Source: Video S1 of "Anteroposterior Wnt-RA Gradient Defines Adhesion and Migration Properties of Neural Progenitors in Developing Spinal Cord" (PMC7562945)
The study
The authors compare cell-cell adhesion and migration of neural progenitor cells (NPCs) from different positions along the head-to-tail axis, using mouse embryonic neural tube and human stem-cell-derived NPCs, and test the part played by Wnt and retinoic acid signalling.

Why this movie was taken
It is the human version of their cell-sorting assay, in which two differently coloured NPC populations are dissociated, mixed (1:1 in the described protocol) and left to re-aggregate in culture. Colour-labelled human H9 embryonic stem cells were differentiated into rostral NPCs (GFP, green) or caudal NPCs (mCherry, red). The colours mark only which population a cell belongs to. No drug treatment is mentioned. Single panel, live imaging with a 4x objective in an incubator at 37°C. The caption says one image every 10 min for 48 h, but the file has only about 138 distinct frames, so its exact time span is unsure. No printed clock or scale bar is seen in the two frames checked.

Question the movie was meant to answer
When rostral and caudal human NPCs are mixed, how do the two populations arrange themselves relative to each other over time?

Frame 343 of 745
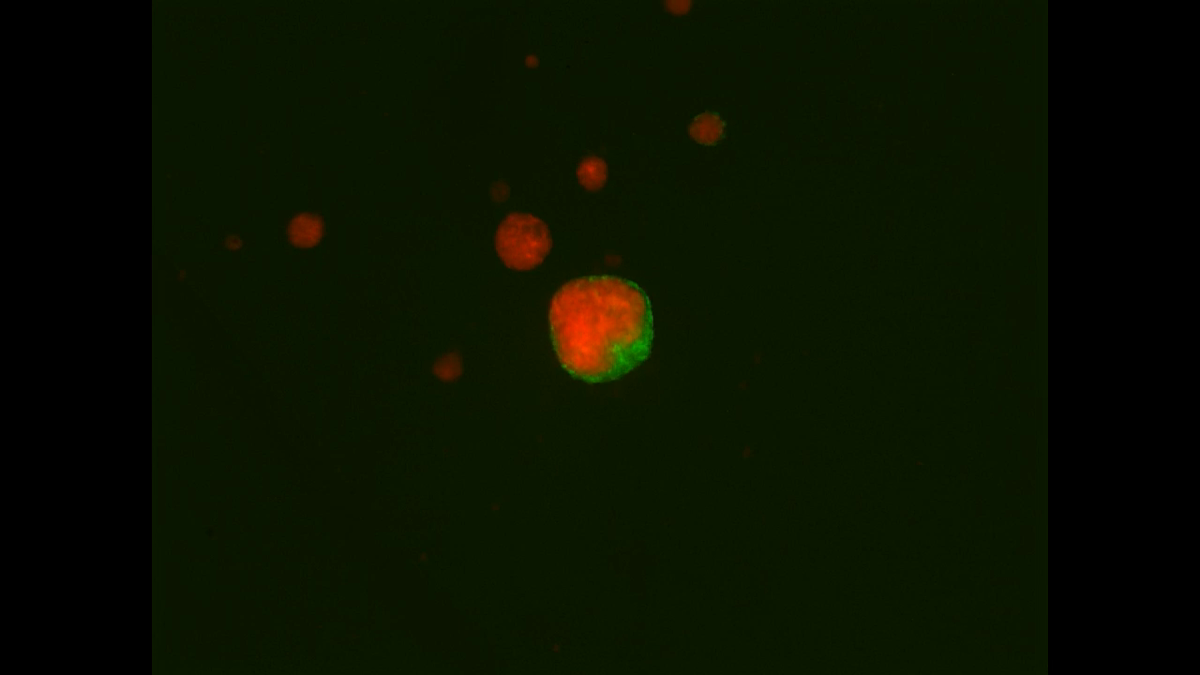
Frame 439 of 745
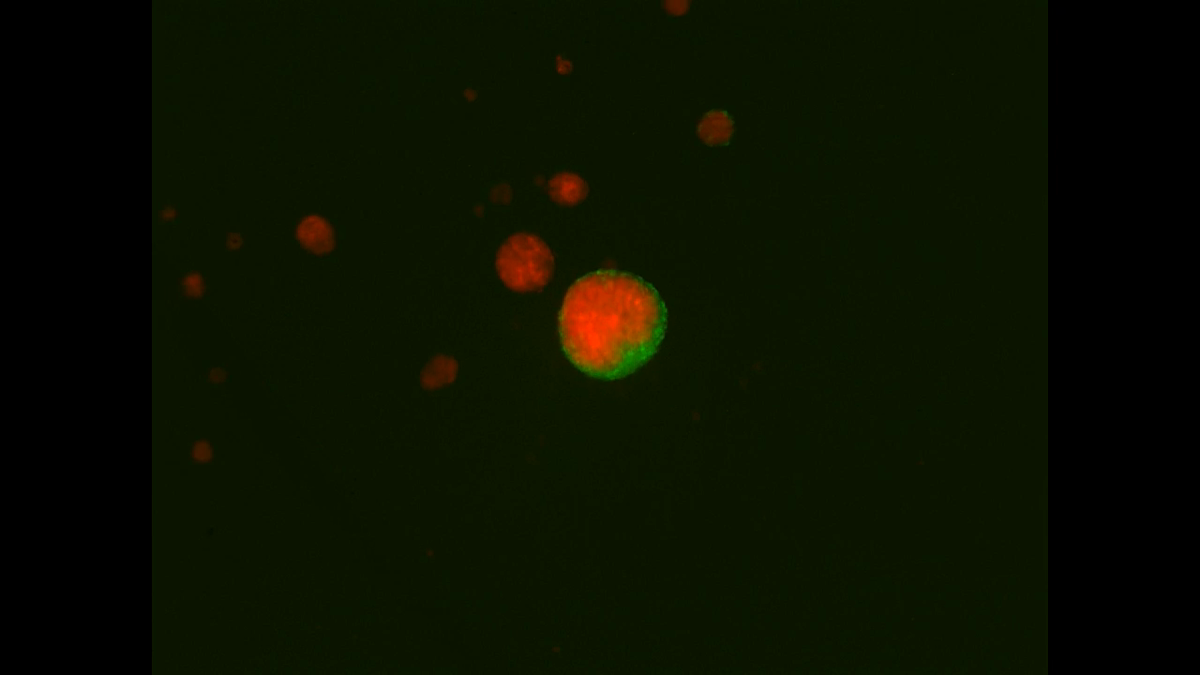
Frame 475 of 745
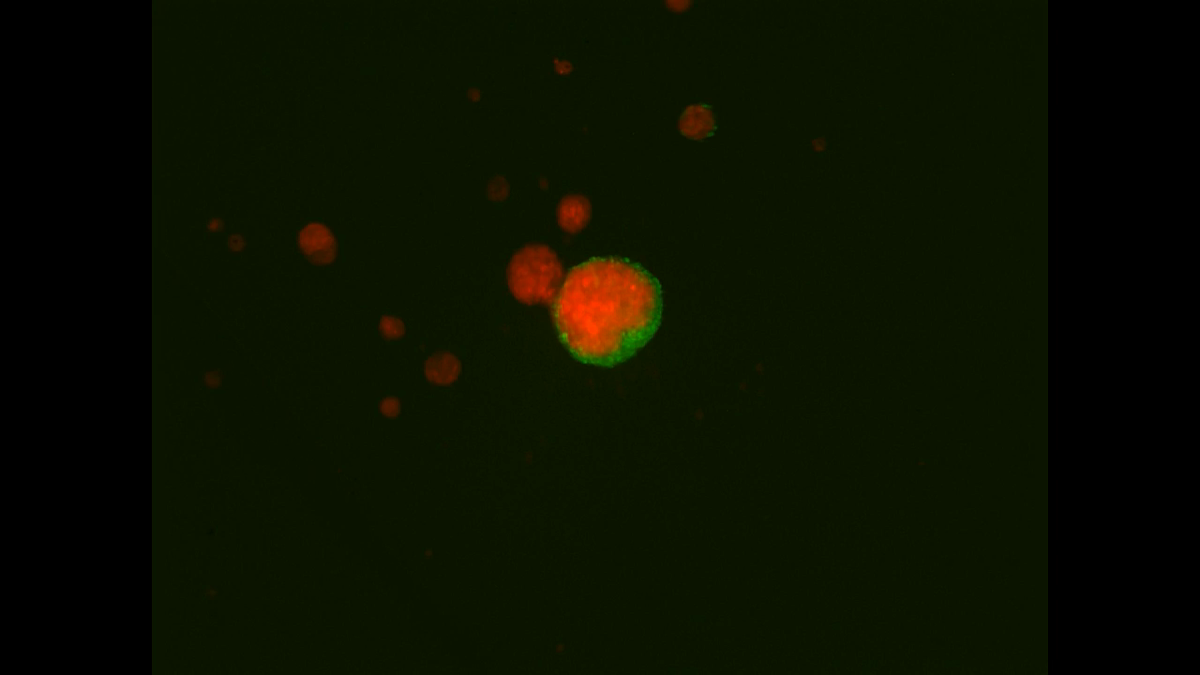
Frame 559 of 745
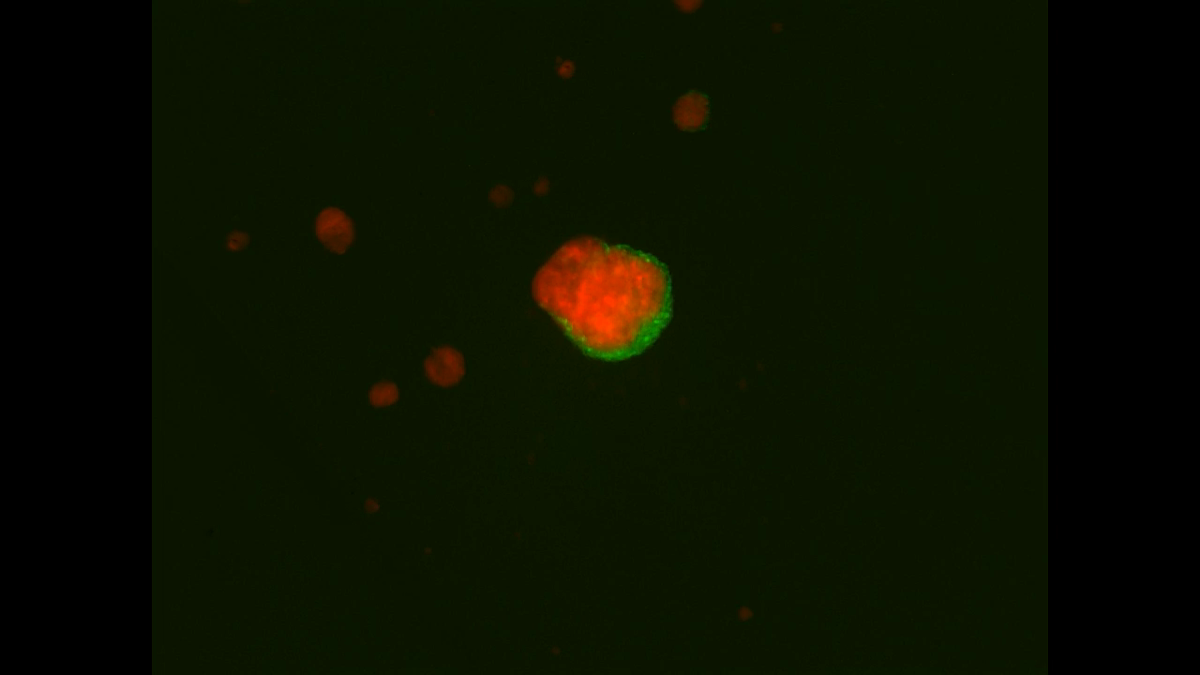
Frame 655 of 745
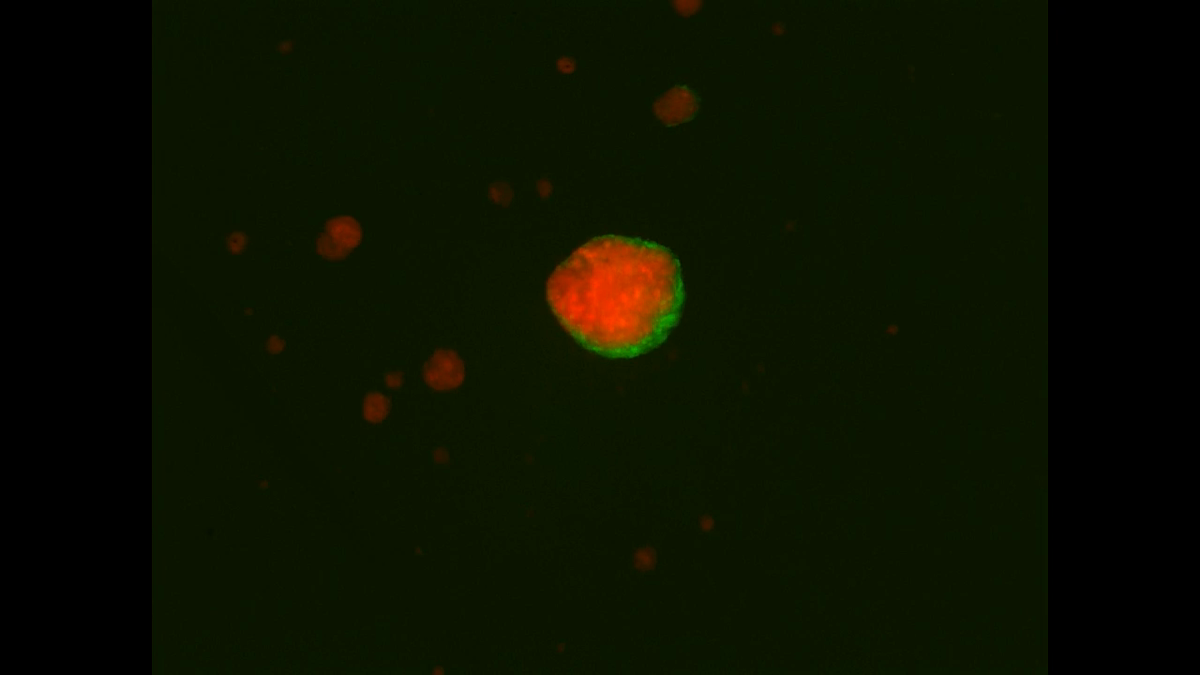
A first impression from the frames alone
Caudal tissue fuses through a rostral covering and the intervening GFP line disappears. Seen: at 475–489 a fine GFP line and an mCherry dip lie between the two caudal tissues. By about 511–532 the line fades and the mCherry becomes continuous, while GFP stays at the edges of the contact. A closed shell of the less cohesive population might be expected to insulate the core from new caudal contacts, but this one does not. Inference: caudal–caudal contact displaces or breaches a thin rostral layer, so envelopment may be locally reversible. Projection of rim cells from above or below the contact is a serious alternative.

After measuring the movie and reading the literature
Tail-type tissue fuses at a thinly covered spot
In one event, a ball of tail-type neural cells fused with a clump whose visible edge was already wrapped in head-type cells; the thin layer faded from the contact and later covered the newcomer's outline, but whether the layer was pushed aside or buried cannot be told.

The central claim rests on one event, and its key test is missing: rostral cells cannot be followed in the seam in single-plane 4x images. The nearest substitute, GFP summed over the whole contact, did not fall (2674 to 2657).

Rostral cells (GFP) creep over a caudal core (mCherry) until, by frames 433-463, the visible margin is GFP-positive all round. On the flank covered last, a naked caudal sphere docks at frame 469.

The reader's observation holds. After bleed-through correction, a GFP line separates the two caudal tissues at 475-487, fades through 505 and has no detectable peak at 529; the mCherry valley nearly closes by 505, leaving a step and a slight dip. Of 36 angles round the aggregate, the five contiguous contact angles show the five largest falls in rim peak, so bleaching or general defocus is not the cause.

What became of the layer is less clear. First the line broadens with its summed GFP unchanged; then, after 505, the middle of the seam loses about a quarter. GFP collects at the contact corners and rises in adjoining sectors, but the whole-contact sum is level. That fits cells spreading to the edges, and also a tilted or partly buried layer. An earlier docking at frame 151 speaks for burial: its GFP seam peak persisted to about 211 while red had nearly joined by 163-175. So clean loss is 1 of 2 dockings. Afterwards the uncovered outline shrinks from 90 degrees to none by 697; much of that gap was the newcomer's own naked surface, so 'reversible envelopment' overstates it.

The likeliest reading (about 50%) is ordinary tissue fusion: caudal surfaces join, the thin rostral layer shifts toward the edges, and rostral cells later cover the newcomer. Displacement, breach and cohesion as cause are all untested.

The paper uses this movie only to show the enveloped end state, with end-point classes in its figures. Its other two movies are scratch assays. The nearest paper, PMC5595299, shows coated human spheroids clearing epithelium from the seam and keeping it outside; PMC7788919 shows adhesive cores of colliding ES aggregates fusing apart from the periphery. What remains is one live example in neural progenitors. Light-sheet tracking of rostral cells at bare and covered contacts would decide between displacement and burial.

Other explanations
(1) A rostral layer stays buried, tilted or blurred in the seam. FOR: whole-contact GFP sum unchanged and GFP retained in the earlier docking; line broadens first; sphere texture contrast falls 0.068 to 0.049, 463-499; an inward shoulder wedge at 523-577. AGAINST: the band in the middle of the seam falls by about a quarter after 505, and no line returns. About 35%; partial burial may coexist with clearing.
(2) The contact was bare above or below focus from the start. FOR: last and thinnest flank to be covered. AGAINST: the in-focus rim there was positive to 469 and then lost. About 12%.
(3) Death or reporter loss in seam cells: untested, about 2%.
(4) Bleaching, focus or display scaling: only the contact angles fall below 0.70. About 1%.

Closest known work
NEAREST, PMC5595299 (opened, passages): human mesenchymal spheroids coated with epithelial progenitors fuse; coat cells leave the seam and are restricted to the outside by day 2, likely by migration; differential adhesion is invoked. Same: coat gone from seam, cores join, coat outside. Differs: both spheroids coated, epithelium on mesenchyme, sampled daily. Left as new: one live example with neural progenitors and one naked partner, on a scale of several images.
PMC7788919 (opened, passages): adhesive ES cores appear to fuse when mixed spheroids collide, segregated from the less adhesive periphery. No seam loss or re-covering in passages read.
PMC10403547 (opened, passages): inner clusters coalesce during 3D sorting under tissue tension; no external sphere.
PMC4388528 (opened, passages): palate seam cells are displaced and extruded; in vivo, different tissue.
PMC9188751 (not opened; search abstract): palate seam removed by streaming migration.

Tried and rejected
My first draft said the GFP line in the earlier (frame 151) docking was gone by about 175-187: the profile shows it persisting to about 211, so it is no longer counted as a repeat. Net loss of GFP from the contact: true at 190-220 deg, not for the whole sector. Conservation by total GFP: the total rises about 260k to 323k from 469 to 601, so it is uninformative. Spot tracking in the earlier seam drifted to the rim and was dropped. The coverage jump at 469-475 is largely geometric, from merging the naked sphere into the mask. The GFP-mask rim map cut off the new lobe after about 510 and was replaced. Fusion times on bare and covered sites were not compared: too few events and different sphere sizes.

